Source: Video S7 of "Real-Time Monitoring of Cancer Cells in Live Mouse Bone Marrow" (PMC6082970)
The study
The authors set up two-photon imaging windows on bone marrow in living, anaesthetised mice (skull calvarium, or a femur graft in a dorsal chamber) to follow cancer cells injected through the tail vein, among the host's own marrow cells.

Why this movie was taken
It belongs to a drug experiment in the calvarial window, with imaging 1, 24 and 144 h after intravenous gemcitabine, a chemotherapy drug; this is the 1 h movie. Green should be host CX3CR1-GFP cells (monocytes and macrophages) and red MCF7-RFP human breast cancer cells, going by the matching figure; the caption itself does not name them, and video numbering differs between the main text and the captions. Single panel, 120 frames; the printed clock runs from 0 to about 2 h, so about 1 min per frame. The clock does not count time since the drug. Scale bar 50 µm.

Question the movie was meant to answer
What do the green and red cells in the marrow do at this time after gemcitabine, in number, shape and movement?

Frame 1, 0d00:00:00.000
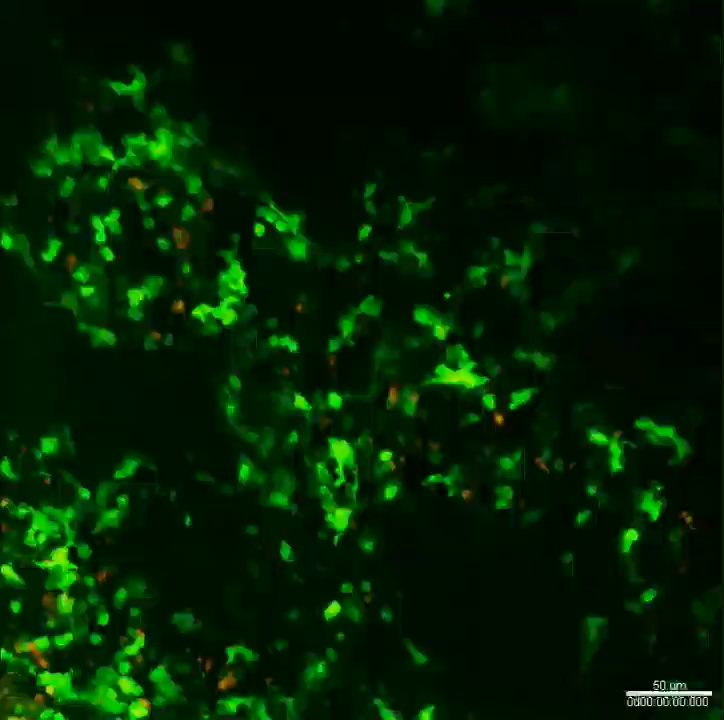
The calvarial marrow fills cavities in the skull bone, where blood cells form among thin-walled sinusoids. CX3CR1-GFP should mark monocytes, which mature here and leave through the sinusoids, and resident macrophages, which stay and clear dying cells and debris. MCF7-RFP cells injected into the tail vein would have arrived by blood. Gemcitabine, a deoxycytidine analogue, blocks DNA synthesis, so it mainly hits cells in S phase, both tumour cells and dividing marrow precursors. Death usually follows over many hours to days, so about 1 h after the drug this movie probably serves as a near-baseline for number, shape and movement.

The host myeloid population is still abundant. Many compact, rounded GFP cells, about 10 µm across and probably monocytes, mix with elongated or branched, macrophage-like cells and tight clusters in which single cells cannot be separated. They occupy irregular pockets between unlabelled regions that could be bone, vessel lumens or unlabelled marrow. RFP-positive bodies are far fewer and dim, mostly single but in small groups in the densest GFP marrow, at the lower left. Most are only about 5–10 µm, small for whole MCF7 cells (median about 17.5 µm when recovered from spiked blood, PMC7782084). They also give signal in the GFP channel, so some may be fragments, engulfed material or autofluorescence, or partly out-of-focus cells. Motility cannot be judged from one frame.

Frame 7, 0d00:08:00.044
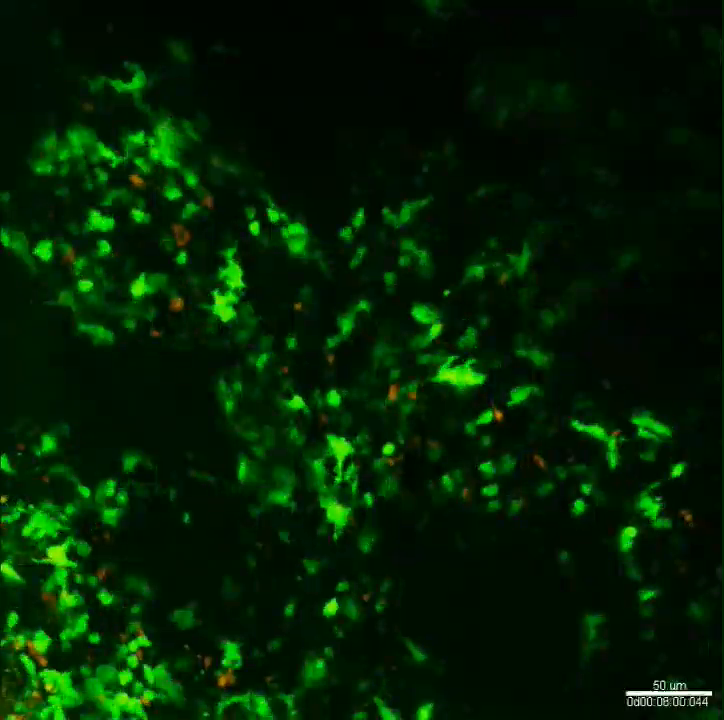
The GFP myeloid cells are actively remodelling and crawling, so their motility machinery still works early after gemcitabine. This fits a drug that blocks DNA synthesis without directly stopping the actin cytoskeleton. On the left of the central marrow, a bright cluster lost a side arm about 10–15 µm long within the first few minutes; either a cell pulled in a protrusion or a neighbour moved against it. Small rounded cells, probably monocytes, shift by up to about a cell length or change shape, though crowding makes many identities uncertain. The large, bright macrophage-like cell near the centre stays anchored while its edge changes from broad to jagged, as if probing its surroundings.

Most RFP bodies hold position and shape, so the GFP movement is not tissue drift. Their persistence argues against material passing in blood, but they could be lodged tumour cells, engulfed remnants or autofluorescence. Neither population shows a clear net loss or widespread fragmentation.

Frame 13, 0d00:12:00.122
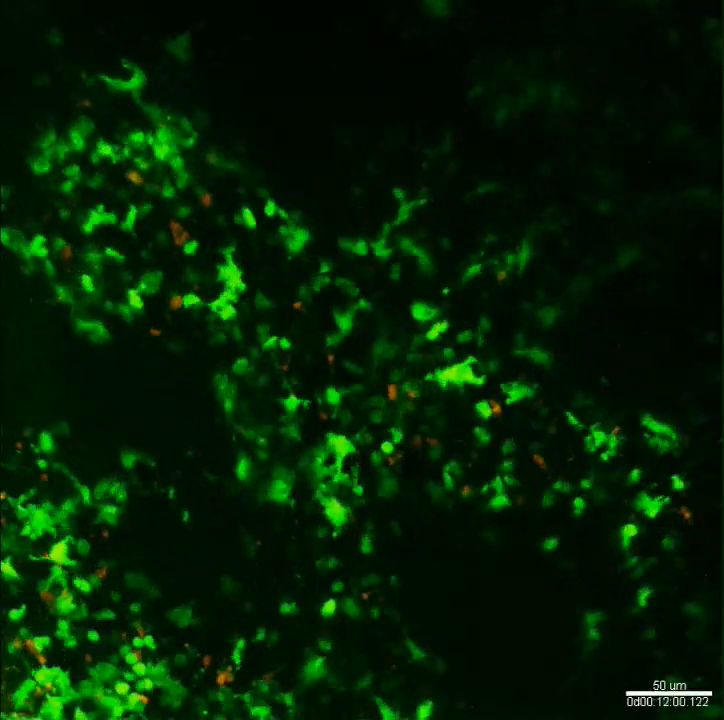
The host myeloid cells are showing two behaviours: anchored cells remodel their arms while small rounded cells move between them. Left of centre, a macrophage-like cell holds its position but goes from irregular to star-shaped with short radial processes, which fits local sampling by actin-driven protrusions. The bright cluster above it, which earlier lost a side arm, now sends a lobe outward over several minutes until it lies against an RFP body. On the right, a GFP cell rounds up against another RFP body. Contact is clear, but uptake is not, since neither RFP body visibly shrinks or moves.

Farther right, a long-armed cell pulls into a jagged, compact form. Two small cells, probably monocytes, close from about 15 to 8 µm apart. RFP bodies stay put, with no sign of early tumour-cell loss.

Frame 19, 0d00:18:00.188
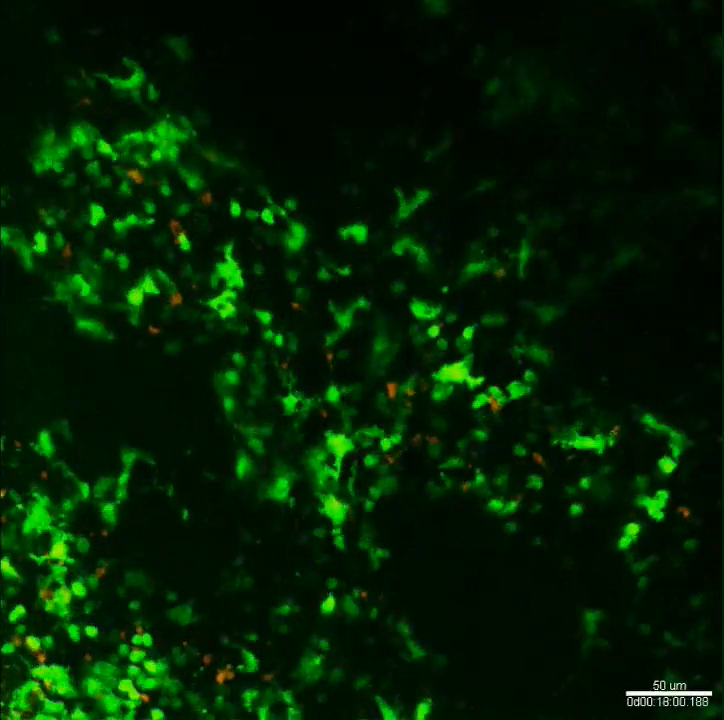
The host myeloid cells are making brief contacts and moving on, and no engulfment is evident. On the right, the rounded GFP cell stays pressed against its RFP body for about 3-4 min, then slides off to one side. By 18 min elongated GFP cells lie beside that body again, yet it keeps roughly the same size and place. Left of centre, the lobe touching another RFP body overlaps it near 15 min and is then gone from that side, leaving the RFP behind. The lobe I attributed to the bright cluster may therefore have been a separate cell crawling past. Such touch-and-release suggests sampling or simple crowding; none of these RFP bodies is visibly cleared.

Farther right, the jagged macrophage-like cell first compacts, then spreads into a process about 35 µm long, with one end still near RFP material, so its earlier rounding was reversible remodelling, not an early sign of death. Above the large central macrophage, two small cells, probably monocytes, separate by roughly 10 µm in 4 min. Neither population shows clear net loss.

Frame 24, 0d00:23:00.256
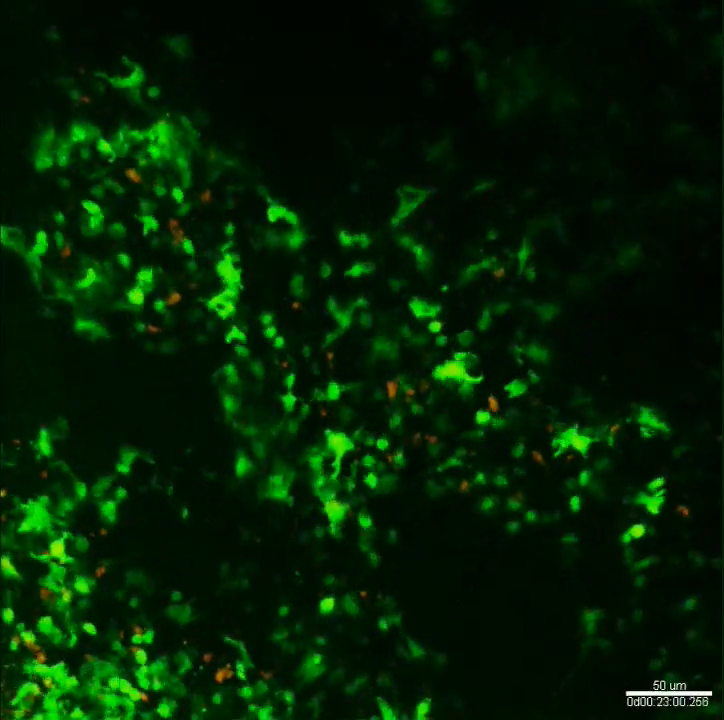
The myeloid cells keep touching and releasing their targets. Right of the large central macrophage, a GFP cell draws over an RFP body, overlaps it at about 20-21 min, then slides off. Its outline merges by 22 min with a second small GFP cell that had been lying on the other side. By 23 min one bright, rounded cell sits beside the body with a dimmer one next to it, so which of the two had overlapped it is uncertain. The RFP body is left behind whole, about 9 µm long, so it was not cleared. A third GFP neighbour withdraws the other way and compacts, so the group at this body is breaking up, not building a stable cluster.

Farther right, the stretched macrophage-like cell first puts out a faint, rounded veil, then shortens from about 35 to 20 µm and becomes star-shaped. The central macrophage ends with a thin, curved rim around a dark, round space. Both could be actin-driven ruffles or cups; the rim may be wrapping an unlabelled cell, but closure and uptake are not visible.

Most RFP bodies stay put, and neither population shows clear net loss, which suits a near-baseline.

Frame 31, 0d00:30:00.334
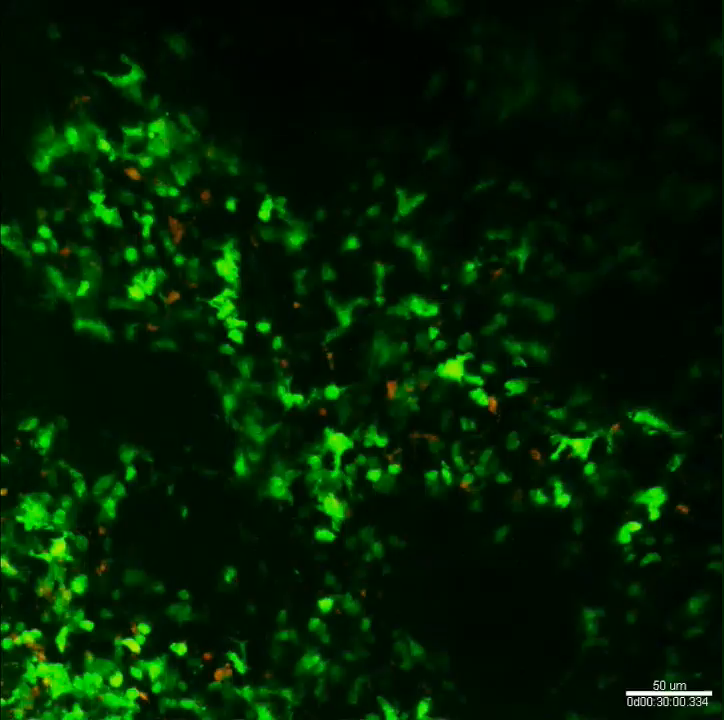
The same RFP body is crossed again, this time by the rounded GFP cell left beside it, probably a monocyte. It comes up from one side at about 25 min, stretches along the body, covers it by 27-28 min and leaves on the opposite side by 29-30 min. The RFP body reappears where it was, so the cell crawled over it, in front or behind, and did not carry it off. Repeated passes without removal weaken the case for active clearance here.

The central macrophage keeps its curved rim for about 5 min. Around 28 min its arms nearly enclose the dark space, then by 30 min the rim is gone, no dark vacuole remains, and a small separate GFP cell lies just beyond where the rim had been. Retraction of a ruffle or cup, or that cell moving out of the gap, fits better than completed engulfment, though the cup could have closed out of focus.

Farther right, the star-shaped macrophage spreads into a flatter form with several arms, and its neighbour stretches to about 30 µm. The myeloid cells remain active, and neither population shows clear net loss.

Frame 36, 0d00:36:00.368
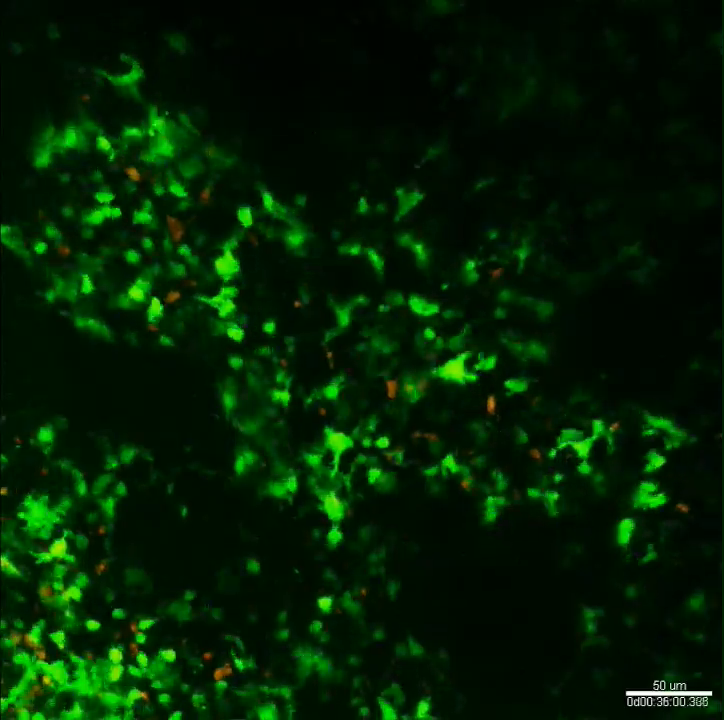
The host myeloid cells are now leaving one RFP body alone. The small GFP cell that last crossed it, probably a monocyte, crawls about 10 µm away and merges in outline with the large central macrophage by 32 min. A second small GFP cell has been sitting separately beyond the macrophage's upper side throughout. By 33-34 min a lobe runs up the macrophage's edge toward it, and by 35 min the two are joined in one outline at the far corner. The lobe is probably the first cell sliding along the macrophage, though it could be the macrophage's own arm. The RFP body remains whole and nearly uncovered, so this contact too ended without removal.

In the upper left pocket, a jagged bright mass beside another RFP body first compacts, then resolves into two GFP cells about 10 µm apart. Neighbours moving apart is likelier than division, since no dividing cell shape is seen.

Farther right, the star-shaped macrophage stays anchored while it raises an arm toward nearby RFP material and spreads a broad veil from its other side, consistent with continued actin-driven probing. Neither population shows clear net loss.

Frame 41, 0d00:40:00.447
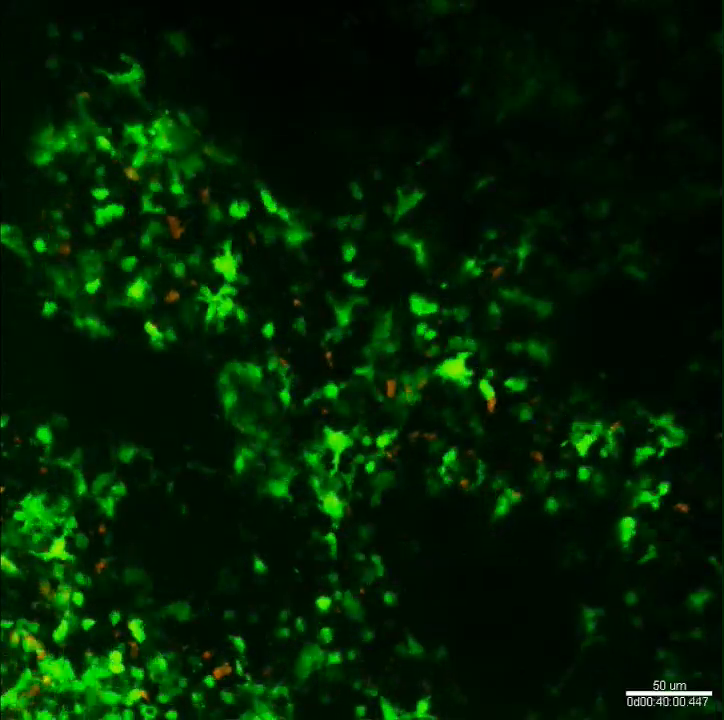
A small GFP cell, probably a monocyte, returns to the RFP body that was left bare. From the joined outline at the central macrophage's upper corner, one cell separates, crosses about 15 µm and stretches against the body's near end by 40 min. That shows a crawling cell and not a macrophage arm, but two small cells had met there, so this need not be the earlier visitor. The body stays in place, partly overlapped, so another visit still ends without visible removal.

Along the lower edge of the upper left pocket, another GFP cell moves about 10 µm onto a small RFP body, which now shows through it. This could be early uptake or simple overlap; carrying the body away would be stronger evidence.

Nearby, an anchored macrophage-like cell changes from a compact form with side arms to a star of radial processes. A rounded neighbour slides about 8-12 µm up along its side and merges with it by 40 min, so at least one ray of the star may be that cell. Neither population shows clear net loss, and the actin-driven behaviour continues unimpaired.

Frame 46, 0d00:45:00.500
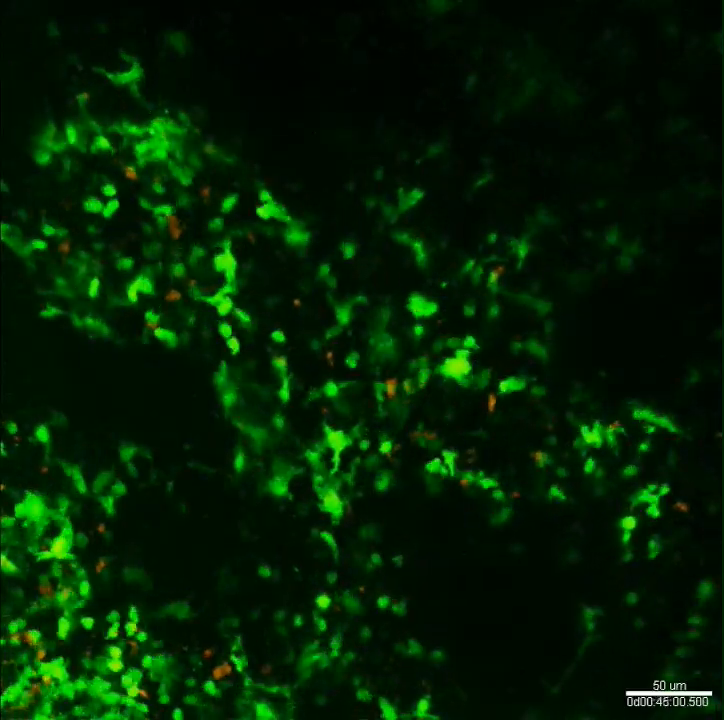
The myeloid cells again release the RFP bodies they were touching. The small GFP cell that had reached the body beside the central macrophage rounds up on its near end at 41 min, spreads away from it at 42 min, and by 43 min has merged in outline with a GFP neighbour. The body is left bare and in place. In the upper left pocket, the GFP cell overlapping a small RFP body also slides about 10 µm along the margin without carrying it, so overlap now fits better than early uptake. Another GFP cell approaches the body from the opposite side by 44-45 min.

The nearby star-shaped cell loses its radial processes by about 43 min. A rounded cell, probably a monocyte, then comes off its lower side while another crawls up from the marrow below, and by 45 min the two lie in a line. Some of that "star" may therefore have been small cells crowded against an anchored macrophage, rather than its own arms.

At the far right, a branched cell becomes a bar nearly 30 µm long. With rapid remodelling and no clear net loss in either population, there is still no visible early drug effect.

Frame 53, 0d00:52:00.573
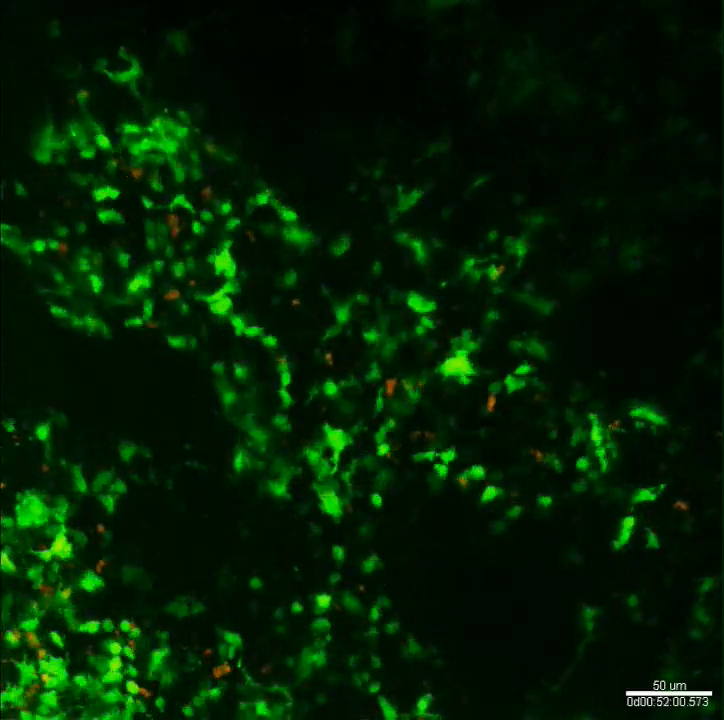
The small host myeloid cells, probably monocytes, are moving in file beside an anchored macrophage in the upper left pocket. The two rounded cells lying below it at 45 min draw into one compact, ring-like outline by 46 min. Between 48 and 51 min this mass lengthens and branches, and by 52 min a beaded string about 25-30 µm long bridges the macrophage and a strand of GFP cells to its right. The beads suggest several cells in a line, perhaps following a vessel wall or stromal track, though neither is labelled.

RFP bodies are again touched and left. A GFP process reaches the upper end of a large one by 47 min, overlaps it at 48-50 min, then draws back into an arch above it. At the pocket's lower edge, two GFP cells close over the small RFP body from both sides, covering it at about 48-49 min; from 50 min they slide off together, and by 52 min it lies bare, in place.

At the far right, the nearly 30 µm bar shortens to about 20 µm as a neighbouring cluster elongates. Neither population shows clear net loss.

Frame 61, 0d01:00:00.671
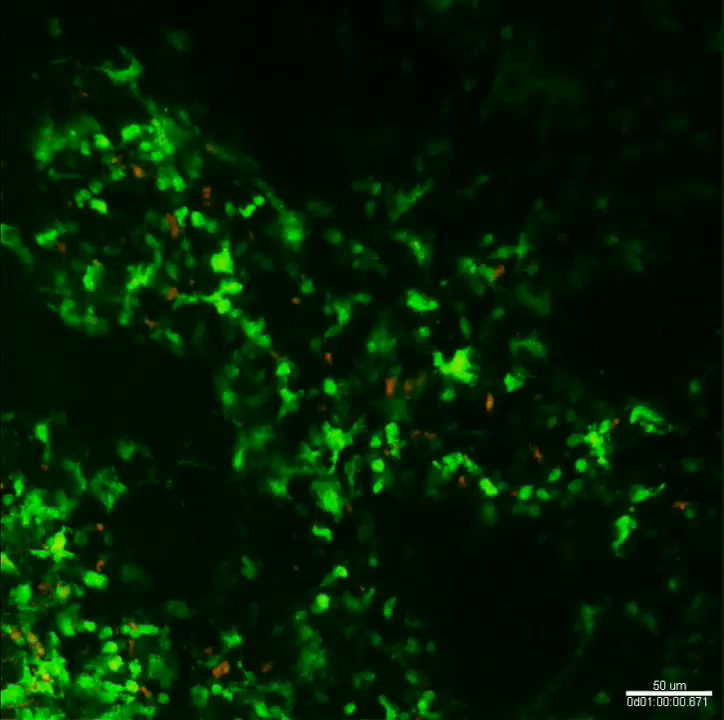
The small GFP cells, probably monocytes, break their file beside the anchored macrophage and then re-form it along the same path. The beaded string holds until about 53 min, opens gaps by 55 min, and by 57 min leaves a compact mass just under the macrophage. By 59 min beads bridge the gap again, and at 60 min they form a thicker strand. Reuse of this route strengthens the idea of a structural guide, such as a vessel wall or stromal track, though crowding hides whether the same cells return.

Farther along the strand, GFP outlines a dark centre at 56-57 min, then opens by 59 min; a passing cup or two curved neighbours could explain this, and uptake is not shown. Above, another short row of small cells swings away from a larger, fixed cell.

The GFP arch over the large RFP body collapses into a cell that overlaps it near 59 min, then shifts aside, leaving it in place. The central macrophage spreads new lobes. Neither population shows clear net loss.

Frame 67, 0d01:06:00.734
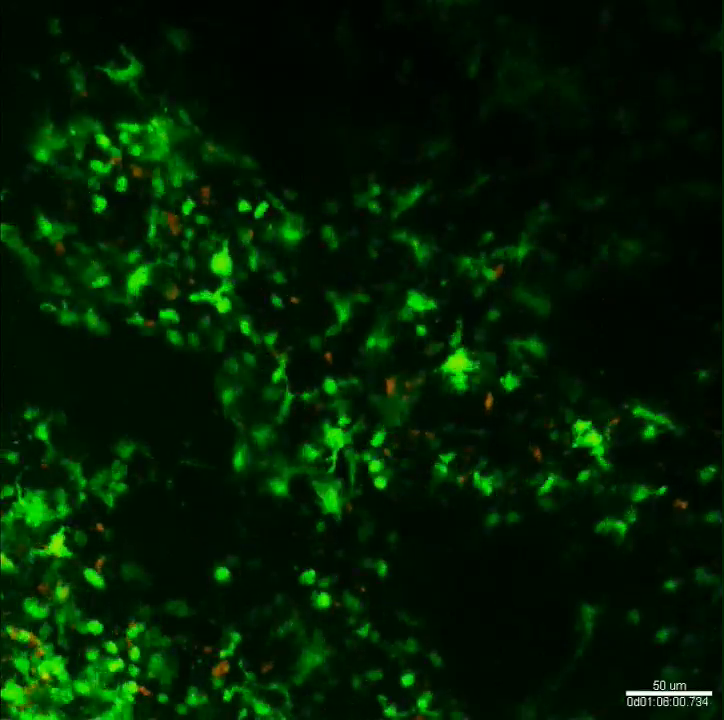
The small GFP cells, probably monocytes, dissolve their file beside the anchored macrophages again. The thick strand has gaps by about 62 min, and by 66 min it is a few rounded cells above a thin, branching, string-like form at its lower end. So the route is shared only intermittently.

On the pocket's left, a macrophage-like cell seems to send a process down to a small RFP body at 63 min. The tip is separate by 64 min and crawls about 13 µm along the lower margin in 2 min, so it was probably a monocyte leaving the macrophage's side, while the macrophage compacts. The RFP body stays put, in view. Another GFP cell withdraws its arm about 10 µm from a second RFP body within a minute.

Below, a solitary GFP cell crosses a dark area: faint and elongated at 60 min, it crawls about 15 µm by 66 min, at 2-3 µm/min, while it brightens and rounds up. It is probably rising into focus as it moves, and its pace is that of crawling, not of carriage in blood. Neither population shows clear net loss.

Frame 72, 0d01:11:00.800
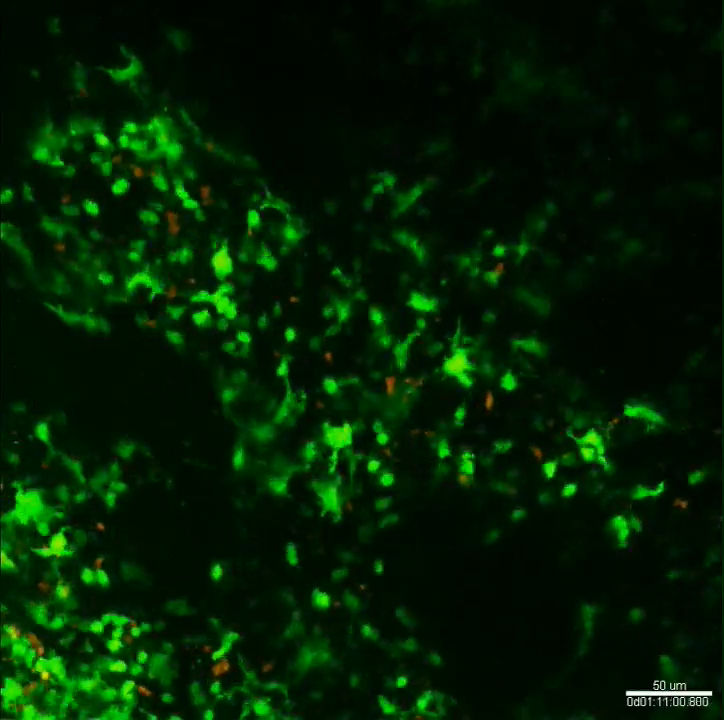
The small GFP cells, probably monocytes, keep crawling as anchored macrophage-like cells remodel around them. In the sparse marrow below the central region, one rounded cell leaves a stationary neighbour and elongates as it travels about 15–17 µm in 5 min. This clearer track supports active amoeboid migration. The solitary cell that appeared there earlier narrows but hardly moves, so it is not in flowing blood.

In the upper left pocket, two neighbouring cells meet at about 67 min. By 71 min a rounded cell sits below a thin GFP arch reaching an anchored macrophage; the arch could be a pulled-out tail or the macrophage's own process. Along the pocket's lower margin, beaded GFP forms merge into a smooth outline nearly 35 µm long, either one stretched cell or several aligned along the edge.

The central macrophage withdraws its side lobes but keeps one long spike. To its lower right, a GFP cell overlaps an RFP body that stays put, so uptake is unproven. Neither population shows clear net loss.

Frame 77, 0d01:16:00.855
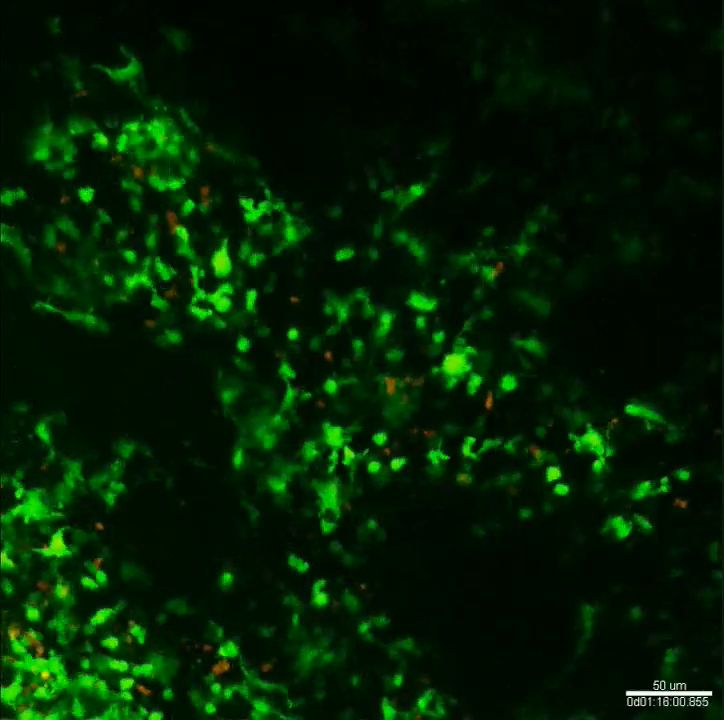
The small host GFP cells, probably monocytes, keep letting go of RFP bodies. To the lower right of the central macrophage, the cell that overlapped an RFP body at 71 min moves about 10 µm away and joins a loose row of small cells spreading sideways; the body stays in place, so that overlap was not uptake. Other GFP cells gather beside the RFP body nearer the macrophage, which draws its star-like processes into a rounder outline but keeps a thin spike.

In the upper left pocket, the rounded cell under the GFP arch spreads and becomes lobed from about 74 min, while the arch persists as a thin line. That makes the arch more likely the anchored macrophage's process than this cell's tail. Below, a bright cluster curls around a dark space and raises an arm; closure is not visible.

The solitary cell in the dark area shifts about 7 µm after 74 min, so it is slowly motile, not simply lodged. Neither population shows clear net loss.

